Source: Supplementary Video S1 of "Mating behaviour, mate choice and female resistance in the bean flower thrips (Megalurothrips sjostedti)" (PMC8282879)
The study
The authors put one male and one female thrips together in a small arena, record what each does and for how long, and test whether the age or mating status of the female affects the behaviour of the male. They also watch thrips in a cowpea crop.

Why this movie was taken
It is part of the basic description of how a male and a female behave when paired in the laboratory. The insects come from a culture reared on French bean pods. The arena is a round hole, 5 mm across and 1.5 mm high, cut in dental wax (the surround in the frames) between a glass slide and a cover slip. It is filmed through a stereomicroscope with LED light; there is no stain or fluorescent marker. The male is thinner and shorter, with a narrow, parallel-sided abdomen; the female abdomen is wider and more curved. Pairs in the study were usually virgin, but the ages and mating status of this pair are not stated. No clock or scale bar is printed, and playback speed is not given; many frames are repeats.

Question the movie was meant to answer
What do a male and a female do when they are placed together, and how does each respond to the other?

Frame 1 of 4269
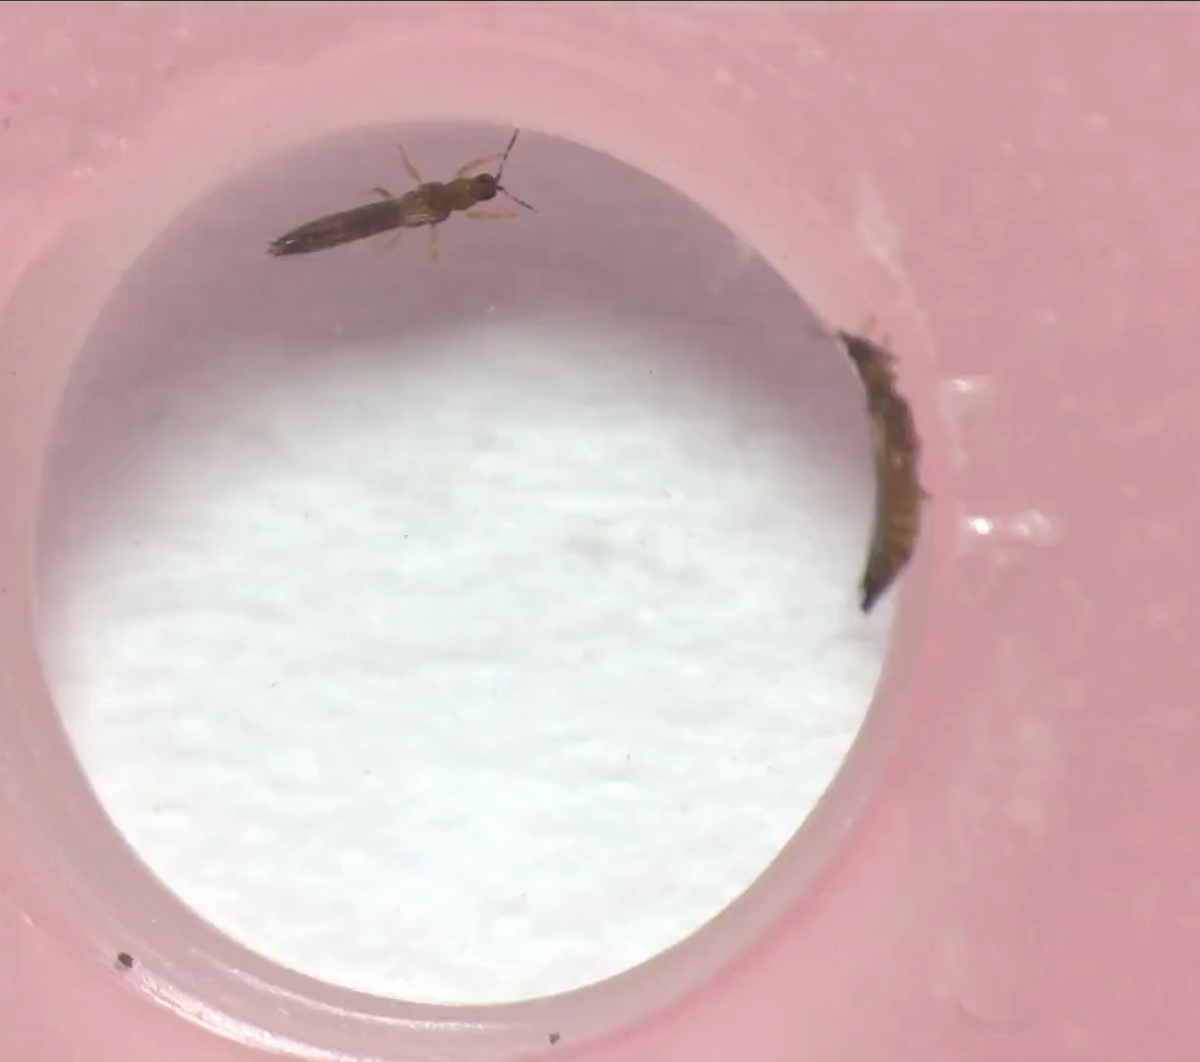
Two adult bean flower thrips share a closed arena about three body lengths across, so a walking insect should soon meet its partner. The one on the glass is probably the male: it is slender, with a narrow, parallel-sided abdomen, and by the arena's width about 1.3 to 1.4 mm long. The one on the wax wall is probably the female, longer and deeper-bodied, though she is seen from the side, which makes the shape comparison less certain.

In thrips generally, antennae carry smell and contact receptors, and males of this species are known to release an aggregation pheromone. At close range, touch and cuticular chemicals probably tell a male what he has met. A thrips male typically mounts and curls his abdomen beneath hers; an unwilling female can raise or flick her abdomen or walk off. Sex is haplodiploid: unfertilised eggs become sons, so a female needs sperm only for daughters and can afford to refuse. The experiment asks how the male approaches and whether she accepts.

At this moment they are not interacting. They sit more than a body length apart, with his legs splayed, wings folded along his back and antennae spread forward. One frame cannot show whether he is walking or has detected her.

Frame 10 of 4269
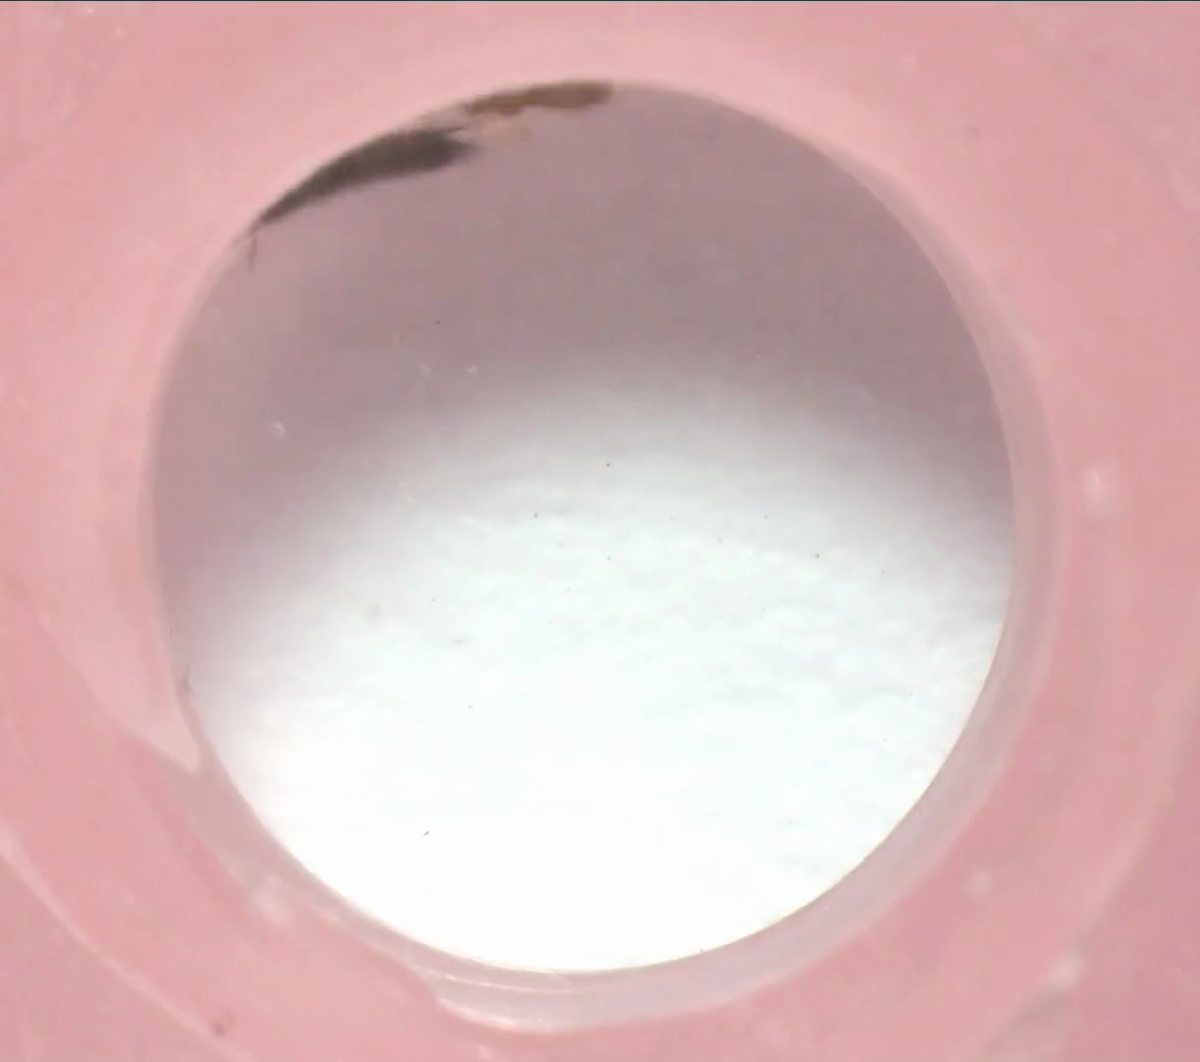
The two thrips are now close together, lying almost end to end along the arena wall, so an encounter may be starting. Adult thrips are generally thigmotactic, keeping their bodies against surfaces as they do inside flowers. Following the rim would probably bring them together here without either having tracked the other by scent.

The darker insect has its narrow end along the wall, with fine projections that look like antennae, and its broad end beside the paler one, which is partly hidden by the wax. If those are antennae, it faces away from its partner. At this spacing touch and cuticular chemicals could reveal sex, but apparent contact may only be overlap at different heights in the 1.5 mm deep chamber. Neither is mounted on the other.

The arena's outline and framing also changed abruptly, so the recording was probably cut or the camera moved. I cannot infer the approach route, its speed or who moved, nor carry over the earlier provisional sexes.

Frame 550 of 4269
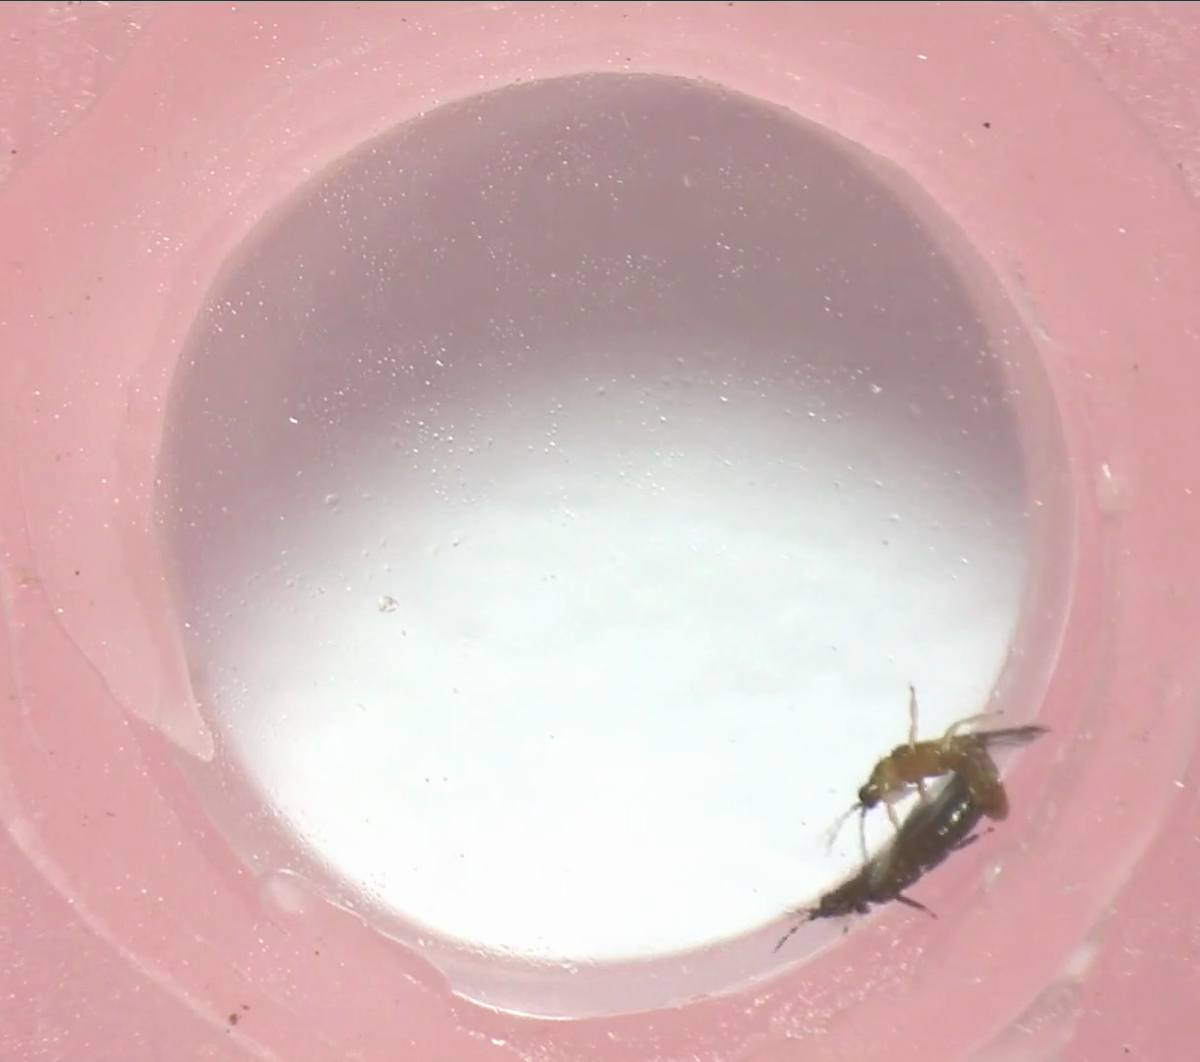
The pair has moved from chance proximity to mating posture, at the second attempt. Body form now suggests the sexes: the paler, narrow, parallel-sided insect is probably the male and the darker one, with the wider, tapering abdomen, the female. Both first walk the rim, mostly on opposite sides, so their early nearness led nowhere. Twice they come nearly head to head, she turns away, and he follows and draws level. He has probably detected her by then; onion thrips react to each other from about 1 to 2 mm (PMC8945011).

The first time he climbs on and hooks his abdomen around hers while she bends her abdomen strongly and carries him about half a circuit. They then part and go to opposite sides. Her bend could be the tail-raising of a receptive female or the arching of a rejecting one, both known in other thrips (PMC6797189, PMC8945011).

The second time she carries him over most of a circuit without a visible break. His abdomen curls around hers, swings free, then curls back, as if he needed several tries to align. Now he leans off her side with his abdomen hooked round to the tip of hers, as genital coupling would require. Attachment and sperm transfer are not resolved.

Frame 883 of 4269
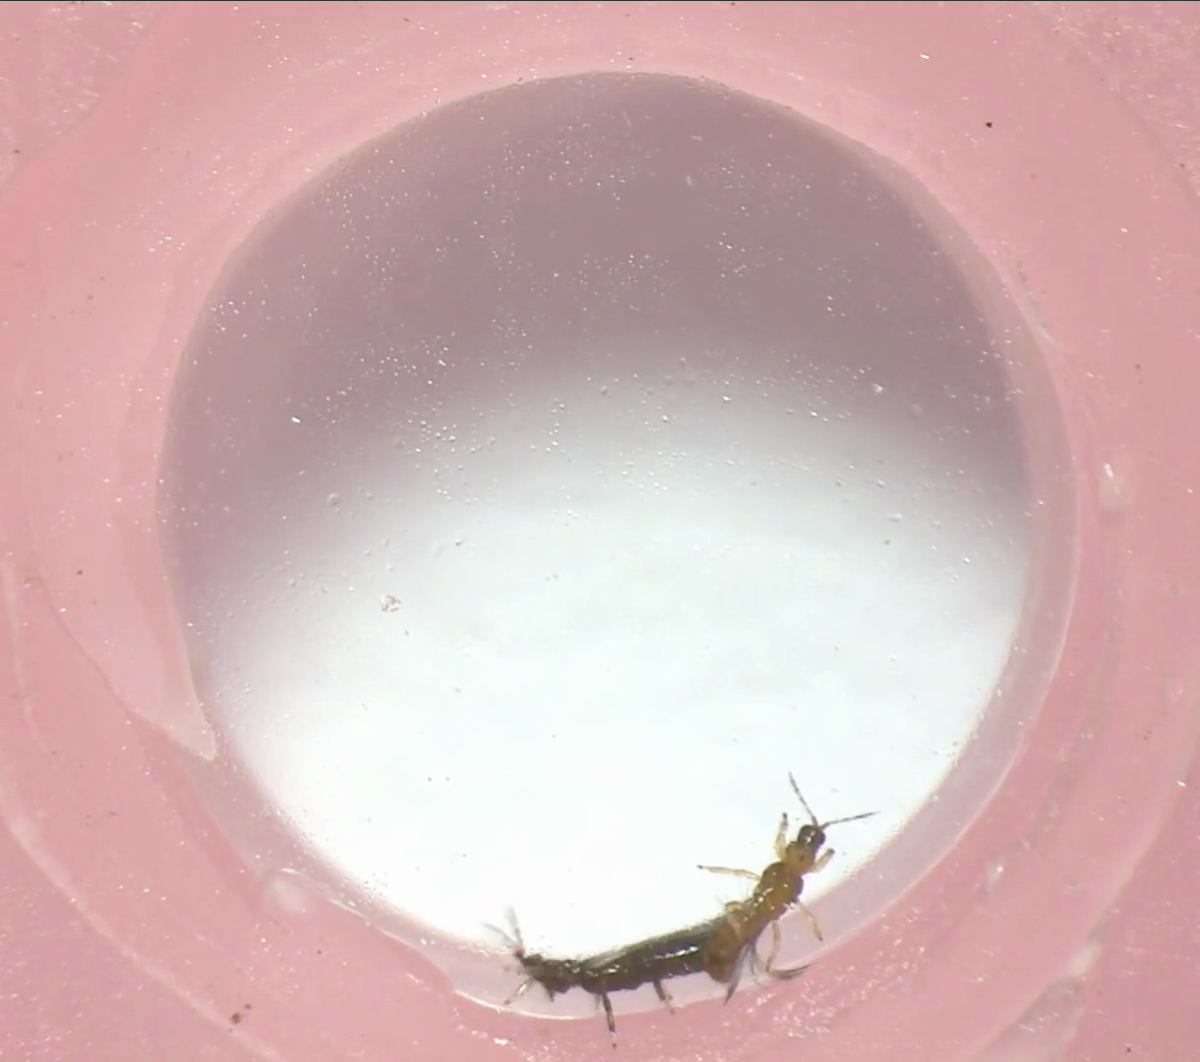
The pair has settled into sustained end-to-end contact, which now strongly suggests copulation rather than another failed mount. Early in the interval the male leaves the side-mounted posture and turns to face away, his abdomen still bent in against her tail end. Meanwhile the female walks nearly 2 mm along the wall and draws him after her. Afterwards their trunks barely move.

The male is not idle. After the turn his middle legs keep sweeping, one of them widely through the air beside him, and then slow until they are mostly held out still. In western flower thrips and onion thrips, males stroke the female's back with a middle leg during mating, and in onion thrips the stroking slows as mating goes on (PMC6797189, PMC8945011). This is probably the same behaviour, although facing away he cannot reach her back; groping for a foothold is an alternative.

Staying joined with no visible leg grip on her points to a genital linkage, although the genitalia and any sperm flow are not resolved. In those two species the male mostly stays above the female and only sometimes ends in a V. Turning probably needs his flexible abdomen to twist.

She neither breaks contact nor shows sustained abdominal flicking, consistent with acceptance, or with an inability to dislodge him. Frame counts cannot give the duration, because playback speed is unknown.

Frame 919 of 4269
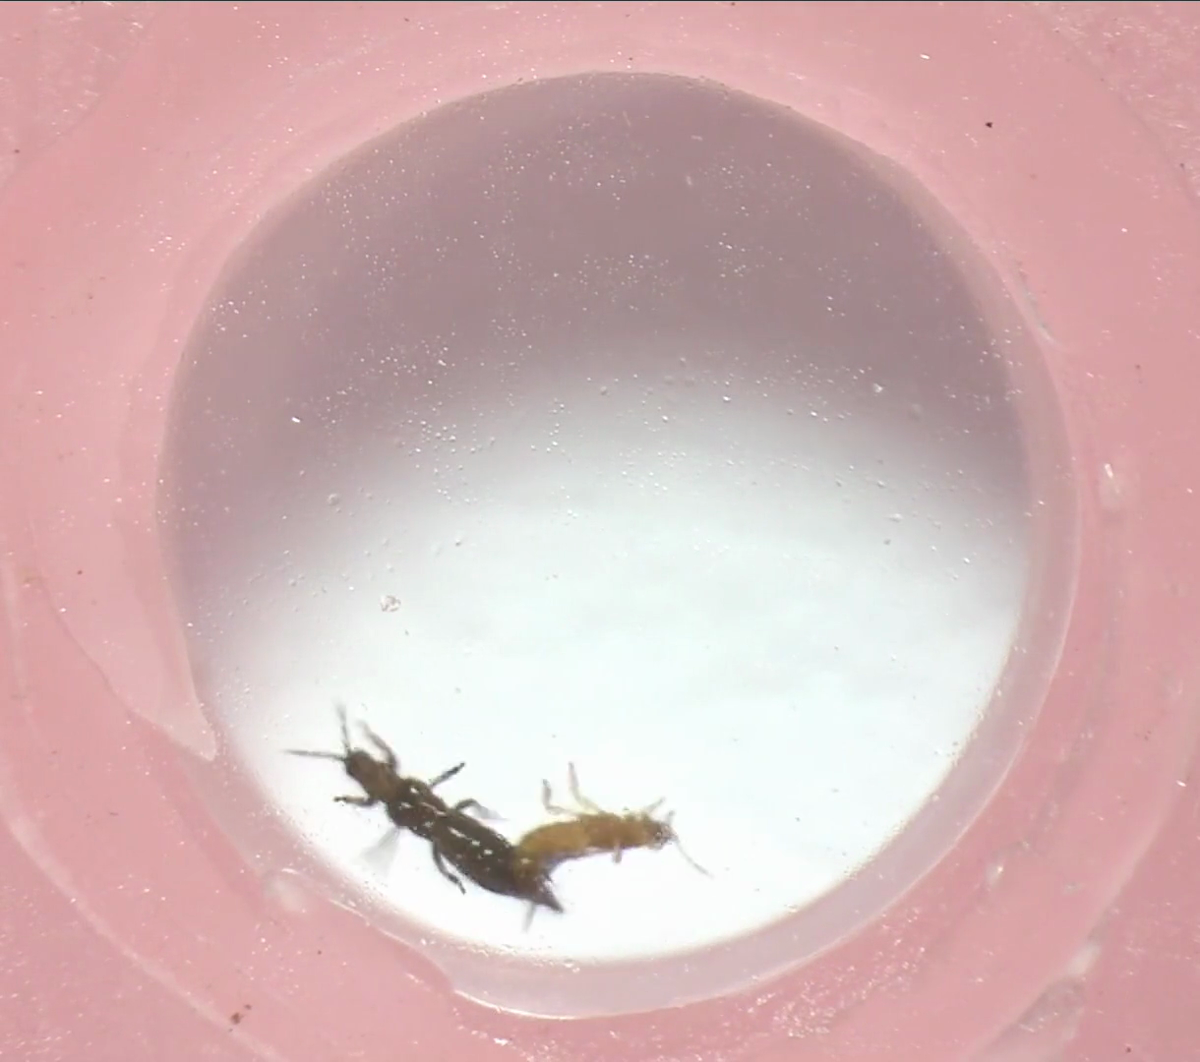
The female is walking again while still coupled, and she tows the male tail-first behind her. She first turns her head and forebody off the wall while he holds his place. She then steps out onto the glass, and by the end he too has been pulled off the rim.

The join survives the pull and the changing angle between their bodies. By the end several of his legs are raised and he seems tipped onto his side, so his feet can hardly be holding her. That strengthens the case for a genital lock, probably his genitalia anchored in her tract. Her pointed tail end seems to project beyond his abdomen, which fits thrips anatomy: the female opening lies beneath the abdomen, ahead of the tip.

Her walking could be an attempt to shed him or ordinary movement during mating; without visible abdominal flicking, the frames cannot separate these.

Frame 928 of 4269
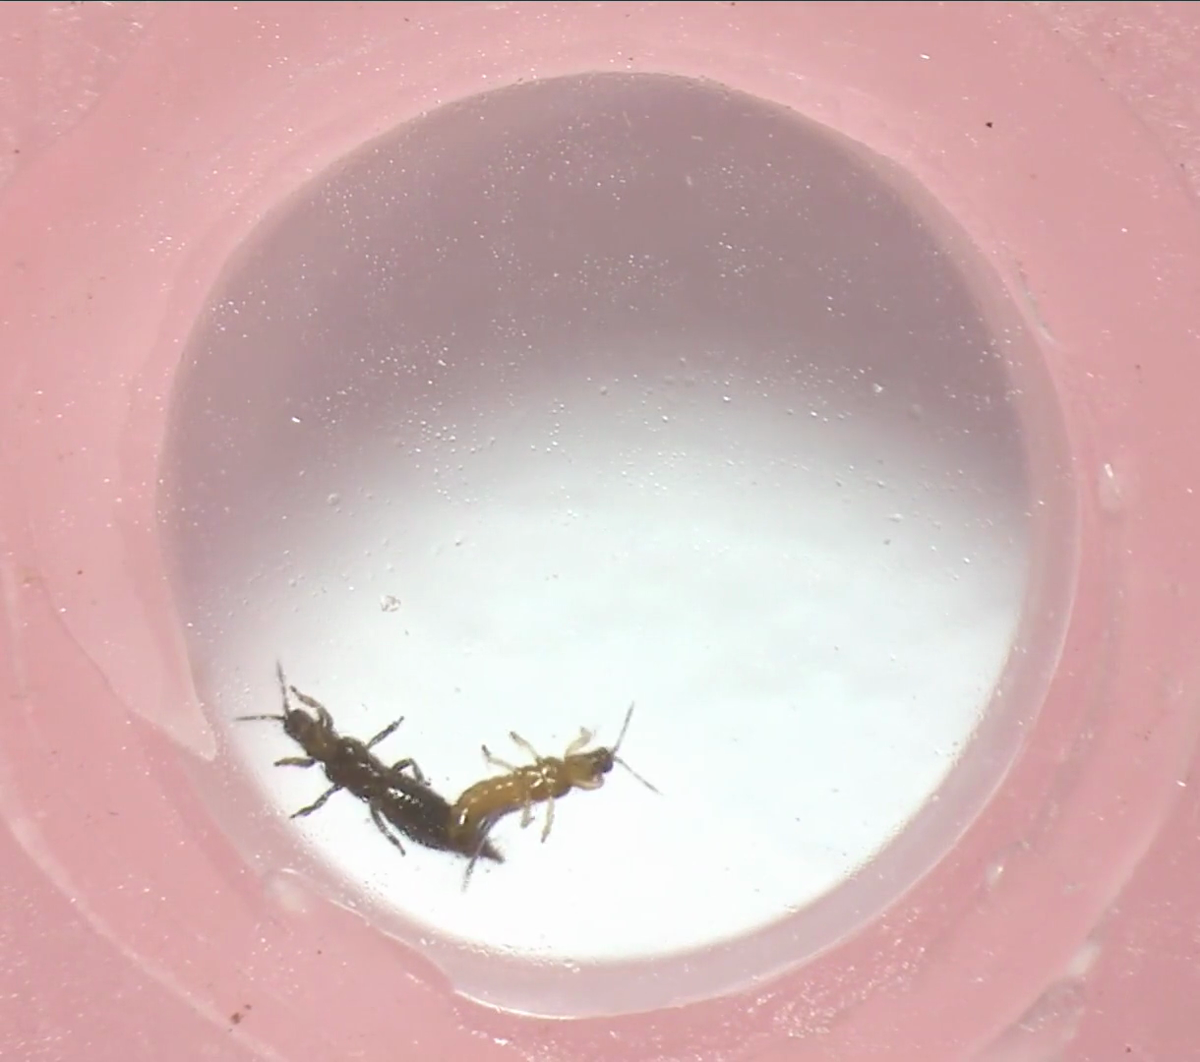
The female takes another short walk forward, about a third of a millimetre by the arena's width, and again hauls the male backwards without breaking the coupling. Her leg, blurred in mid-swing at the start, is soon planted, and she then stands still with antennae extended. This looks like brief stepping rather than a sustained struggle, and I see no abdominal flicking.

The male swings about the shared abdominal joint until the two bodies form a wide V, so the linkage tolerates rotation as well as pull. He recovers from being tipped: his legs spread out on both sides and arise from the face turned toward us, while a narrow dark strip, probably his wing tips, projects past the joint. We are therefore probably seeing his underside. The same seems true of her, since his abdomen reaches over the face we see and her opening lies on the underside. Both are then probably walking on the pane nearest us, the same way up, and he has a footing of his own.

A V-position is known in other thripids, where it can follow when the male slips off her back (PMC8945011). Sperm transfer could continue during such towing, but it cannot be seen here.

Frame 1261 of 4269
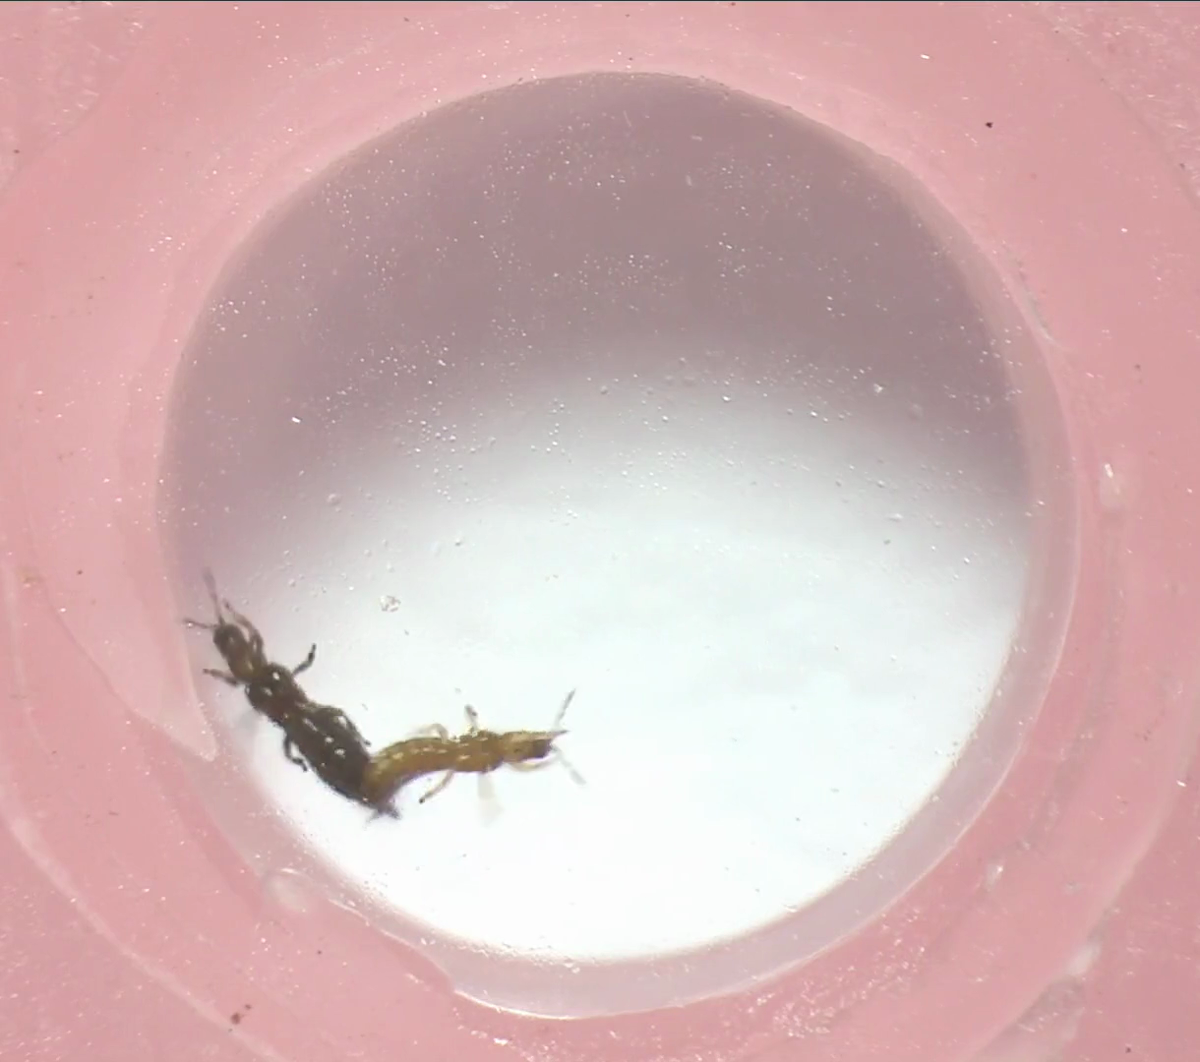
The pair spends most of this interval in quiet copulation, and then the female moves again and takes the coupled male with her. For a long stretch her feet stay planted after at most a small early shift, while his abdomen arches a little more steeply down to the joint and his legs change position only slightly. That stillness would suit sperm transfer, but neither transfer nor abdominal pumping can be resolved.

Late in the interval she first swings her head and forebody over to the wall and back while her tail end and the male hold their place, as if probing the surface with her antennae. Only then does she walk, by roughly half a millimetre by the end, and he follows tail-first by a similar distance. One of his legs and his antennae are blurred, so he is moving them. He probably has footing on the same pane as she does, but whether he steps backward, resists or merely flails is unclear.

The link has now survived repeated towing. Rest broken by short walks, without visible abdominal flicking, looks more like tolerance than sustained rejection. Her return to the rim probably reflects ordinary wall-seeking.

